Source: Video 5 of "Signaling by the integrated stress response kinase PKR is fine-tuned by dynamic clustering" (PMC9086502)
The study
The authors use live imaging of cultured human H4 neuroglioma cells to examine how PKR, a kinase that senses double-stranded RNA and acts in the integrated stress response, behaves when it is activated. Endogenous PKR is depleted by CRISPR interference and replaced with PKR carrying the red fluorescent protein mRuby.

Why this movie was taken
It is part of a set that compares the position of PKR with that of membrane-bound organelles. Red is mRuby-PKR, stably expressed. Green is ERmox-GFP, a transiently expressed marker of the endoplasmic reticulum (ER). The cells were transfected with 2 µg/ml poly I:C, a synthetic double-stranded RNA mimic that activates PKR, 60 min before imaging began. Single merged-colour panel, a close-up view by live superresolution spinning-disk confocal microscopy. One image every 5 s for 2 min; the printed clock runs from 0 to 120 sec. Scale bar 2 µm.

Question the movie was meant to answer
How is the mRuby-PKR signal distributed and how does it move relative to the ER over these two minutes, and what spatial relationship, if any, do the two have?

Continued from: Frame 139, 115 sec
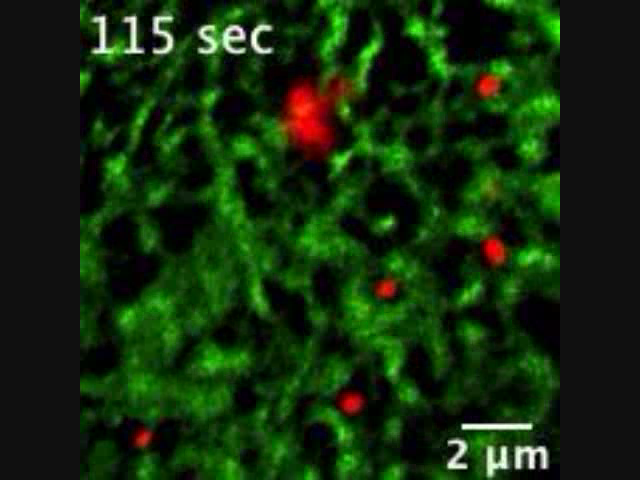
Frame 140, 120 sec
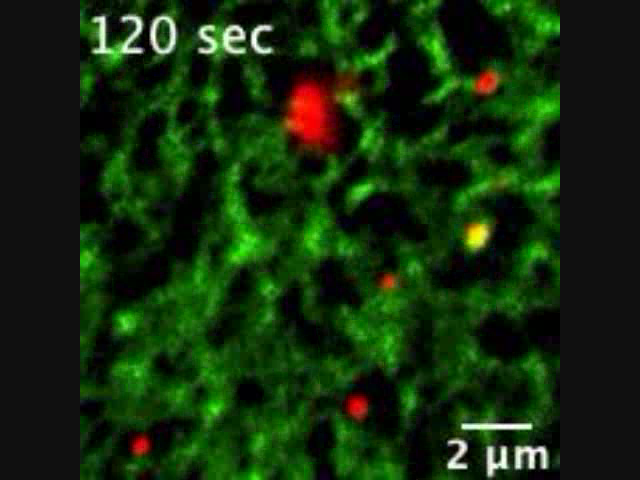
The movie ends with its strongest PKR–ER overlap: the punctum below the uppermost one moves about 0.65 µm into an ER-poor gap, and ERmox-GFP signal now fills its outline, where almost none was present 5 s earlier. That signal is brighter than nearly all the ER in view and is centred on the mRuby to within about 0.05 µm. A passing ER tubule directly above or below would have to match the punctum's size and place by chance, so a different body emitting in both channels and replacing it in focus is at least as likely. GFP trapped with PKR is less likely, since one protein is lumenal and the other cytosolic. With no later image, this is not evidence of recruitment.

The other puncta move only 0.1–0.2 µm. The uppermost exchanges its upper ER patch for a strand meeting its side, while the central one dims, probably leaving focus. The large body looks smooth again, weakening the idea of several packed assemblies.

Over two minutes, PKR stays condensed both in cytosolic gaps and against ER, while ER contacts repeatedly form and break. That fits cytosolic assemblies jostled among ER membranes better than stable attachment, although brief binding remains possible.

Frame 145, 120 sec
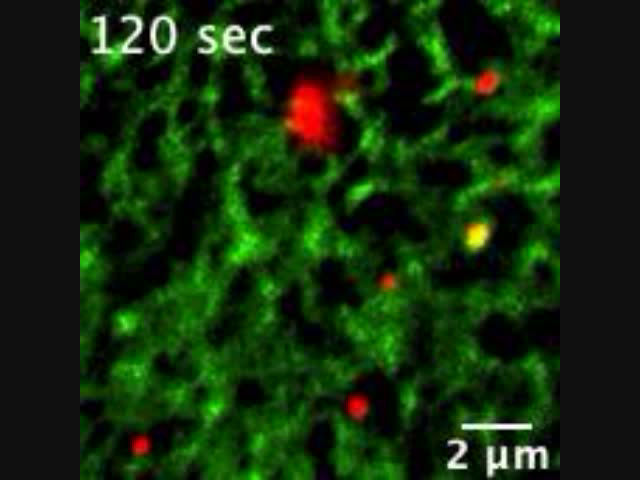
The PKR assemblies and the ER show no new change: the clock still reads 120 sec and this is the same final image held on display. The punctum filled with ERmox-GFP signal therefore remains a single observation, and its unchanged overlap does not show lasting ER association. An autofluorescent body such as a lysosome would also emit in both channels, but it would have done so 5 s earlier, when this punctum carried almost no ERmox-GFP signal. That explanation therefore needs a different body to have taken its place between images.

The lack of a lasting ER partner is plausible for how PKR works. In other work, PERK, a related kinase, spans the ER membrane and phosphorylates eIF2α in response to ER stress, whereas PKR detects double-stranded RNA in the cytosol and can meet its soluble substrate, eIF2, there. PKR assemblies probably need no ER docking to signal, but this movie reports neither kinase activity nor eIF2α phosphorylation, so it cannot test that.

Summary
PKR is a cytosolic kinase. Double-stranded RNA brings PKR molecules together so that they phosphorylate each other, and active PKR then slows translation through eIF2α. An hour after poly I:C, mRuby-PKR is already condensed at 0 s into five bright puncta, a few fainter ones and an irregular body about 2 µm long with a dimmer lobe. In other cells, such poly I:C-induced foci contain the double-stranded RNA itself [PMC9388085]. No assembly visibly fuses or splits through 120 s.

The ER around them changes quickly: the correlation between images of the network is about 0.6 after 5 s and 0.3 after 20 s, with no bulk drift. Puncta typically step 0.1–0.4 µm per 5 s (median 0.2), with occasional moves near 1 µm (uppermost punctum, 70–75 s; the one below it, 75–80 and 95–100 s). Over two minutes the bright puncta end only about 0.7–2 µm from where they began, probably jostled in crowded cytoplasm. The lower-left punctum leaves view at 80 s and one reappears there by 85 s, probably the same body. The central punctum loses about half its signal by 50 s and again at 95–100 s, and recovers each time (by 70 and 115 s), so it probably crossed focus.

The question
The movie answers partly. PKR is concentrated in discrete assemblies rather than spread along the ER, and they show no common preference for it. Bright puncta touch ER in 63% of observations, against 65% for randomly placed spots. The central punctum sits mostly in ER-rich areas, the two lower ones in ER-poor areas.

Contacts look mostly transient. At 65 s ER nearly rings the uppermost punctum, but by 70 s the ring has opened into a hook; also at 65 s, the punctum below it separates from its flanking patch. The longest overlaps are at the large body's lower end (every image, 0–85 s) and across the punctum below the uppermost one (0–45 s); both end without the assembly dispersing. For comparison, about a third to a half of tagged P-bodies in another human cell line stayed with the ER throughout 2 min movies [PMC10088059]. No bright punctum here clearly does so, but five in one cell are too few to exclude a tethered minority. Brief binding is not excluded either: 5 s sampling, one focal plane and limited resolution hide it.

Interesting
1. The punctum that overlapped ER at 0–45 s, nearly all mRuby at 65–115 s, carries both signals at 120 s, with ERmox-GFP brighter than almost all the ER and filling the punctum's outline. A substituted dual-emitting body, ER above or below it, or real association could explain this. Confidence is high for the signal, low for its cause. Test with z-stacks, single-label controls, lysosome dyes and correlative electron microscopy.

2. The large body keeps its lobe while the lobe repeatedly dims (40, 65, 115–120 s) and sharpens (50, 75, 110 s). A similar large irregular mRuby body appears in this study's mitochondria movie under the same treatment, so it is probably not a one-off. It could be one deformable body tilting through focus, joined PKR assemblies, or an aggregate or lysosome holding mRuby. Confidence is moderate that the two parts are linked, low about what they are. Test with volumetric imaging, photobleaching, labelled poly I:C and a lysosome marker.

3. Puncta move independently: steps of any two are nearly uncorrelated. The lower punctum spreads much less with time than free diffusion predicts, while the uppermost one wanders almost diffusively. Some moves reverse (lower-left, out at 60–75 s along the path it came in at 35–50 s; the one below the uppermost, 100–105 s). This suggests local confinement of differing strength with occasional pushes. Confidence is moderate. Test by faster 3D tracking with actin or microtubule depolymerisation.

